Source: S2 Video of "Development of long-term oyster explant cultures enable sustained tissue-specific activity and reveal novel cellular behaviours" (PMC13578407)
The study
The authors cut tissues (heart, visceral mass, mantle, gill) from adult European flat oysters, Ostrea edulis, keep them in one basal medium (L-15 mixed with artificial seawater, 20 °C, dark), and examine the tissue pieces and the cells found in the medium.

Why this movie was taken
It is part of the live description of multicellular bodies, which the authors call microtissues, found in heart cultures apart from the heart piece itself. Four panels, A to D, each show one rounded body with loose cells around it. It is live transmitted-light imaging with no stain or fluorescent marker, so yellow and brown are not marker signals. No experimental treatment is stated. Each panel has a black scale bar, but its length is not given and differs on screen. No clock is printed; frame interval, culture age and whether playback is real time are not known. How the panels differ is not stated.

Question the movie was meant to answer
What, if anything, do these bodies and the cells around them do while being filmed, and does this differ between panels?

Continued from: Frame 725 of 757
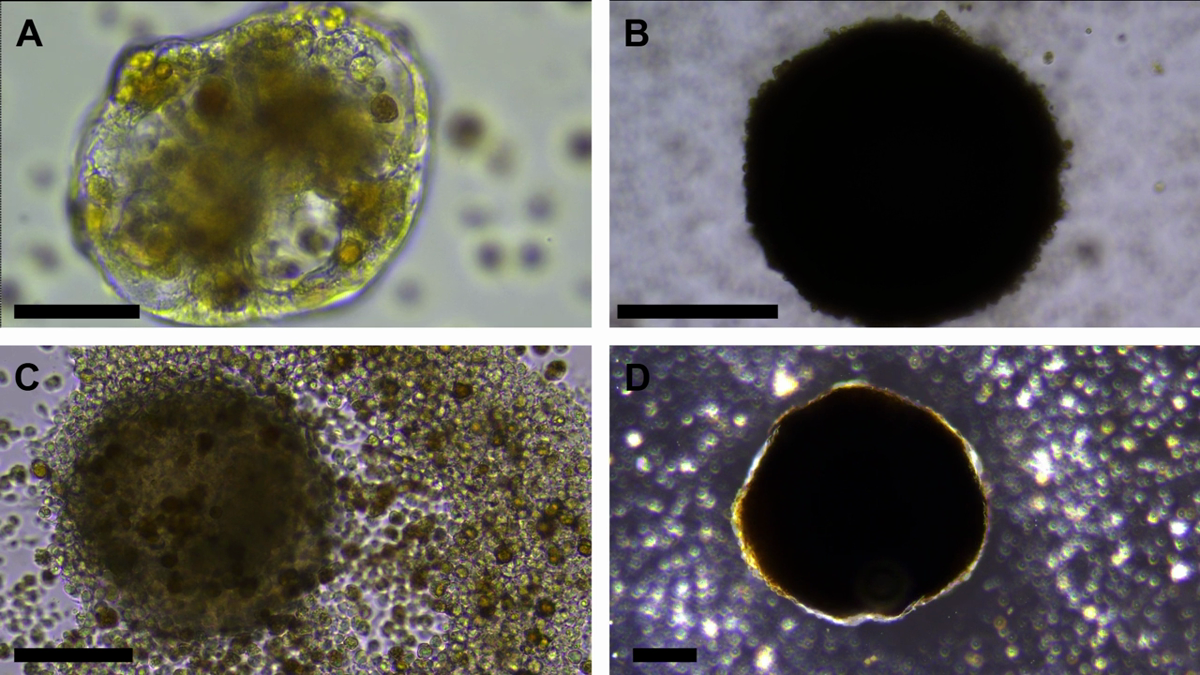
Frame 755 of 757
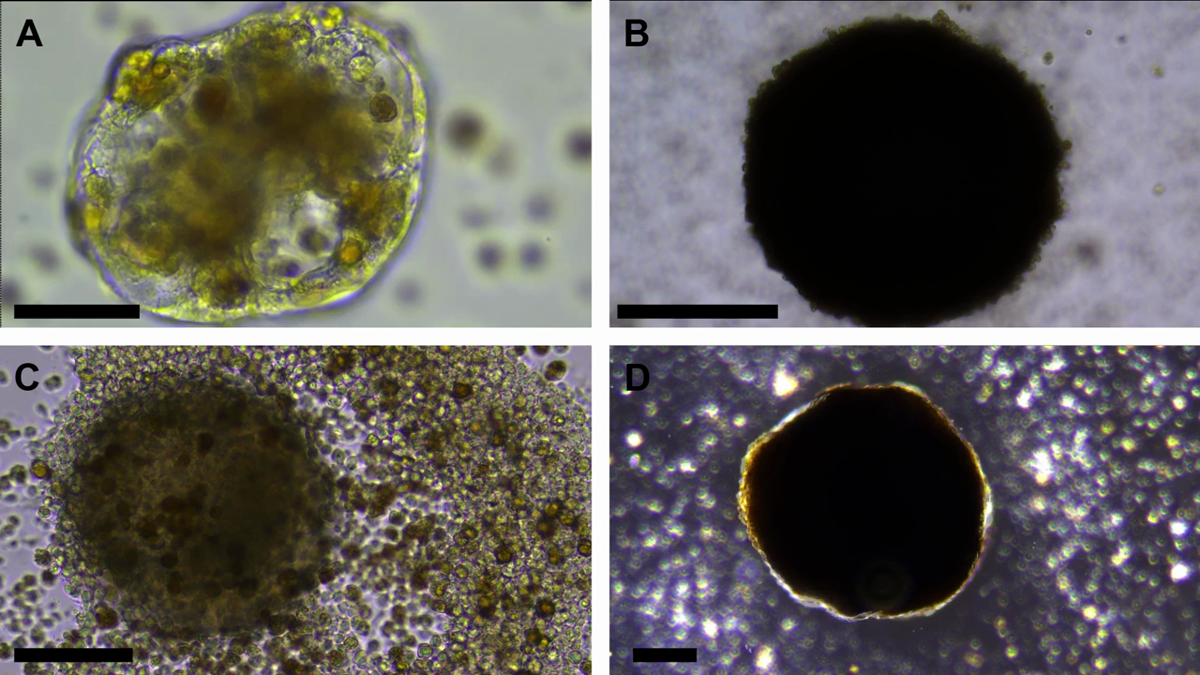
The body in D is still turning clockwise as the film nears its end, by about 25 degrees, for a total of roughly 2.2 revolutions without reversal. Its three steps are all smaller than in the first two laps, so it has lost about a third of its earlier pace. Spin without shortening, round a fixed off-centre pivot, fits cilia better than muscle, although none can be seen. Because the water beside its rim turns with it, the thrust probably comes from a hidden face.

The body in A is changing shape to the last: its lower wall draws in and its left flank bulges out, ending five slow cycles. Local contraction is likely, though rocking could contribute.

The body in B has settled after its last twitch. Its five regular jerks most likely come from heart muscle.

The body in C neither beats nor turns, but the loose cells at its edge are not idle. A patch above it has crept away by about half a cell width over the film, perhaps by crawling or being pulled.

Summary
Four cohesive bodies from adult oyster heart cultures sit among loose cells, many probably hemocytes. Times can be given only as frames, because real speed is unknown.

The body in D spins clockwise throughout, about 2.2 revolutions, without reversing. It finishes its first lap near frame 325 and its second near frame 655, and turns about a third more slowly after frame 640. It turns as one stiff piece about a fixed point slightly off centre. Suspended particles circle it in the same sense but more slowly, so it drags the water round. Cilia with a shared beat direction are the likely motor, perhaps on a hidden face such as the underside, but none were resolved.

The body in B twitches five times, beginning near frames 109, 249, 405, 545 and 683. Each time it jerks about 1% of its diameter in the same direction and slides back, while settled cells behind it stay put. Surviving heart muscle pulling it from a hidden site is the likely cause; oyster hearts in culture can beat for weeks (PMC7271890).

The body in A slowly changes shape. Its lower wall moves out and in about five times, by 1 to 2% of its height, while the left flank often moves the opposite way. C's body neither beats nor turns, but a patch of loose cells above it creeps away by about half a cell width.

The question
The movie answers this largely. The panels differ in kind: D rotates, B twitches rhythmically, A deforms slowly, and only C's neighbours creep. Frames 1, 247, 473, 613 and 755 show D's pigmented segment moving round from the underside; frames 401, 417 and 445 show B before, during and after a twitch. Settled cells hold their places, which excludes stage drift.

The movie does not identify the motors, the cell types or viability. Images are held for about 14 frames, which hides real speed and anything briefer. C's stillness is not evidence of death.

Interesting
1. B is pulled without measurable narrowing, so the contracting tissue may lie beneath it, inside it or beyond the view. I am confident of the twitches and moderately confident of muscle. Calcium imaging, muscle staining and a reversible block of contraction could test it.

2. Water beside D turns with it, whereas cilia sweeping along the rim should push it backward. This could mean that cilia on the underside drive the body. Confidence in the flow is high, in its meaning moderate. Beads, high-speed imaging and acetylated tubulin staining could locate the cilia, and reversible ciliary inhibition should stop the spin. The flow could also help keep the area beside D sparse in cells.

3. A's slow wall movements could be local contraction or gentle rocking, and its cells also blur progressively, so the focal plane or the cells shift too. Confidence in the movement is good, in its cause low. Repeated z-stacks with muscle and viability dyes would distinguish these.

